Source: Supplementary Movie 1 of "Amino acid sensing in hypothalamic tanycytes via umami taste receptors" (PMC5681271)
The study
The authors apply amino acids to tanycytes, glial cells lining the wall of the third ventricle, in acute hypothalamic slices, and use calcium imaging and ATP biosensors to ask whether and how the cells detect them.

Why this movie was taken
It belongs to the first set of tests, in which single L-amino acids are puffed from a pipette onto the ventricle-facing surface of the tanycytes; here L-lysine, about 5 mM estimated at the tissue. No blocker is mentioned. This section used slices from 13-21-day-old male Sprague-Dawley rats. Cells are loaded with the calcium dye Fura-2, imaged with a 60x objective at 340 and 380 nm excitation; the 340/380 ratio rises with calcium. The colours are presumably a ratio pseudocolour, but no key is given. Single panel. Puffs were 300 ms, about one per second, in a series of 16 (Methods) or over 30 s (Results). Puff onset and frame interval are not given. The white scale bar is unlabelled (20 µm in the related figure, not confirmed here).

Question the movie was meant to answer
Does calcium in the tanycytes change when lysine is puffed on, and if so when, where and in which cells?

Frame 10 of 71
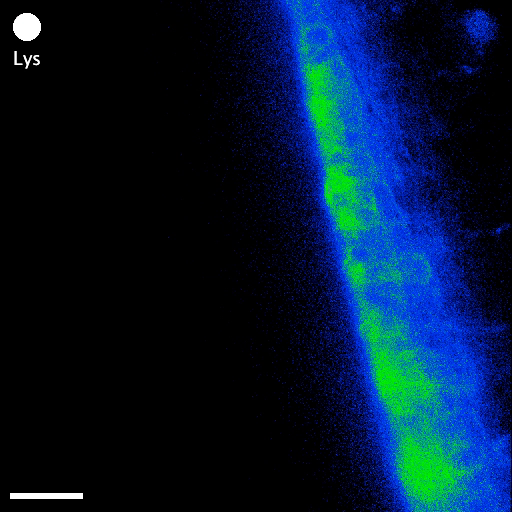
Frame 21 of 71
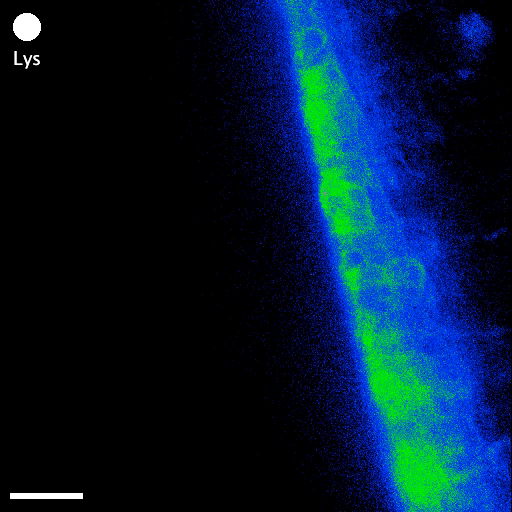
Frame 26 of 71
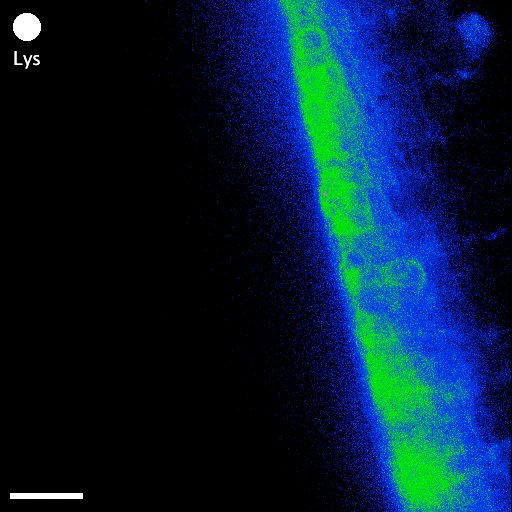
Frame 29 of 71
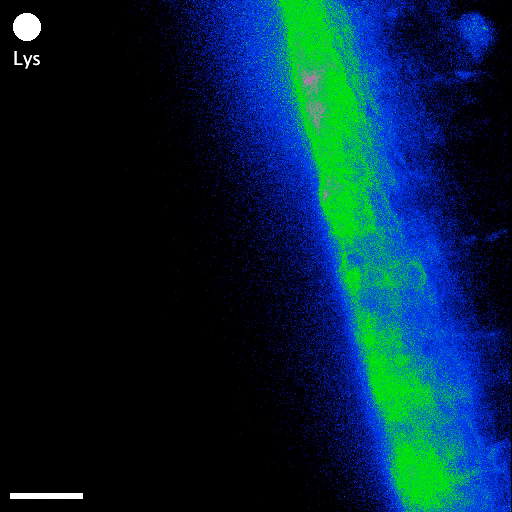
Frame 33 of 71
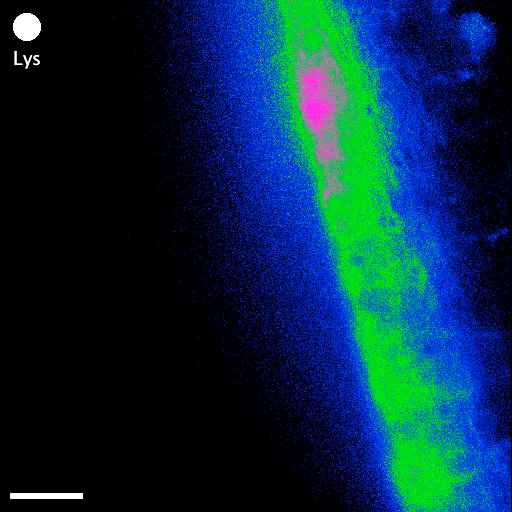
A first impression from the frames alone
Slow on, quick off: a long silent period but a fall in the first image without lysine. About five images under lysine show no clear rise. The signal then climbs to its maximum area over roughly five images, and the domain shrinks clearly in the first image without the marker (frame 49). Simple accumulation and washout with a linear readout would not readily give a long delay and a prompt fall. A steep threshold would: lysine, IP3 or ATP crosses it late and drops below it early. Alternatively, the response ends by itself and only coincides with the end of puffing, as the earlier core decline would allow. The notes treat the fall as evidence that continued lysine is needed, but one puff duration cannot separate these.

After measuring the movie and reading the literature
Late calcium rise confirmed; quick shut-off not confirmed
Brain-lining cells called tanycytes stay almost quiet for the first few images of a lysine application and then brighten quickly, and although the brightest patch shrinks when lysine stops, the signal fades more slowly than it rose.

Untested first: nothing in this movie can show why the calcium rises late or why it falls. There is no blocker, tracer or second puff duration. Counts are image tiles from one slice per movie, not independent cells.

Tanycytes line the third ventricle and respond to puffed amino acids with calcium. The first reader saw a long silence, a climb, and a quick fall when lysine stopped, and proposed a steep threshold crossed in both directions.

The silence is real. Only 18 distinct images exist, and 30 of 30 upper tiles stay under 10% of their rise until at least four images after the marker appears. Tissue displacement supports the marker in the lysine and arginine movies but not in alanine. Slow build-up of lysine is not excluded.

The quick fall is only partly there. In the first image without lysine, 26 of 30 upper tiles lose at least 10% of their amplitude, but none loses 40%, and 20 of 30 fall most steeply later. None of 13 lower tiles drops 10%. Magenta area falls 46%, but the figure runs from -9 to -72% depending on the level chosen, so the display enlarges a modest drop. Climbing between two levels is faster than descending between them in 30 of 30 upper tiles. Some evidence runs the other way: a steep colour scaling makes the drop larger (0.29), and by area the arginine and alanine falls can exceed their rises.

The delay and faster rise repeat in both other movies. The prompt fall does not: 11 of 92 arginine and 1 of 37 alanine tiles drop 10% at once. Ten of 30 upper lysine tiles decline before lysine ends.

The source paper plots such behaviour without discussing it. Its lysine traces have a slow foot, rise steeply near the end of the bar and peak about 10 s later; mouse lysine traces also peak after the bar. Continued rise after the stimulus argues against a simple off-threshold.

The nearest opened paper, on sweeteners, describes a slow low response followed by a rapid larger ATP-dependent one that outlasts the stimulus. The source supports ATP amplification for arginine with blockers. Applying this to lysine here is inference, at about 0.6; the lack of spread along the wall (r 0.02) does not help it.

What is left as new is small: timing counts for one lysine movie. Whether falling drive or self-termination starts the decline remains open; varying puff number with a tracer would decide it.

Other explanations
1. Steep threshold crossed late and re-crossed early (first reader). FOR: 26 of 30 upper tiles drop at least 10% at frame 49; a steep rise. AGAINST: 20 of 30 fall most steeply later; 0 of 13 lower tiles drop; arginine 84 of 92 and alanine 37 of 37 fall most steeply later still; Fig 1e lysine peaks about 10 s after its bar ends. The late-crossing half fits amplification; the early-off half is not supported. About 0.08 as a full account. Decisive test (puff number, dose, tracer) not possible here.

2. Response ends by itself and only coincides with puff end. FOR: 10 of 30 upper tiles (arginine 55 of 92) decline before the marker ends; some Fig 1e arginine cells peak inside the bar. AGAINST: only 1 of 37 alanine tiles does so; onset does not predict time of steepest fall (r -0.01, 0.18, 0.20), a weak test. About 0.3 as a contributor.

3. Slow build-up of lysine at the cells explains the delay. FOR: no tracer; pipette 60 µm away; repeated puffs. AGAINST: tissue moves within one image of marker onset in lysine and arginine; delay differs between movies (2.0, 3.2, 4.6 images), but these are different slices. About 0.25 as a contributor.

4. Movement or focus. Tissue relaxes as the signal falls, but 0 of 13 lower tiles, which share the movement, drop 10%. About 0.05.

5. Marker misaligned. Disfavoured by displacement in 2 of 3 movies; untested in alanine. About 0.05.

Contributors can coexist, so these do not sum to one.

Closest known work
Nearest: PMC5363357 (passages opened). Rat and mouse tanycytes, Fura-2, sweet tastants. SAME: a slow low first response, then a rapid large secondary response dependent on P2Y1 and stores. DIFFERENT: sweeteners rather than lysine; the secondary response outlasts the stimulus by several seconds. What is left as new: only the lysine timing counts from one movie, and the source already plots lysine traces of this form.

PMC5681271 (source, opened): plots such kinetics for lysine, arginine and alanine and proposes ATP amplification; does not discuss latency or offset.

PMC3201978 (passages opened): measures latency and rise time of agonist-evoked calcium in cultured astrocytes, with large cell-to-cell variation. No puff offset.

PMC7322081, PMC11649242, PMC6275304: seen in search results only, not opened.

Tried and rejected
Registration attempt 1 failed; attempt 2 had a +1,+1 px/step bias exposed by a known-shift test and was corrected in a check. A first count script stopped part way and was rerun whole. Magenta area was rejected as a measure of fall speed: its frame-49 change runs from -9 to -72% with the cut-off. My first wording, that the quick off is 'largely a display effect', was too strong: a drop of at least 10% is present in 26 of 30 upper tiles, so it is narrowed to 'real but modest, enlarged by the display'. Movement as the cause was rejected on lower tiles. Matching the movie to the slice in Fig 1e was not possible, and seconds per image are not given (about 3 s is inferred). One literature search on agonist latency returned mostly unrelated papers.

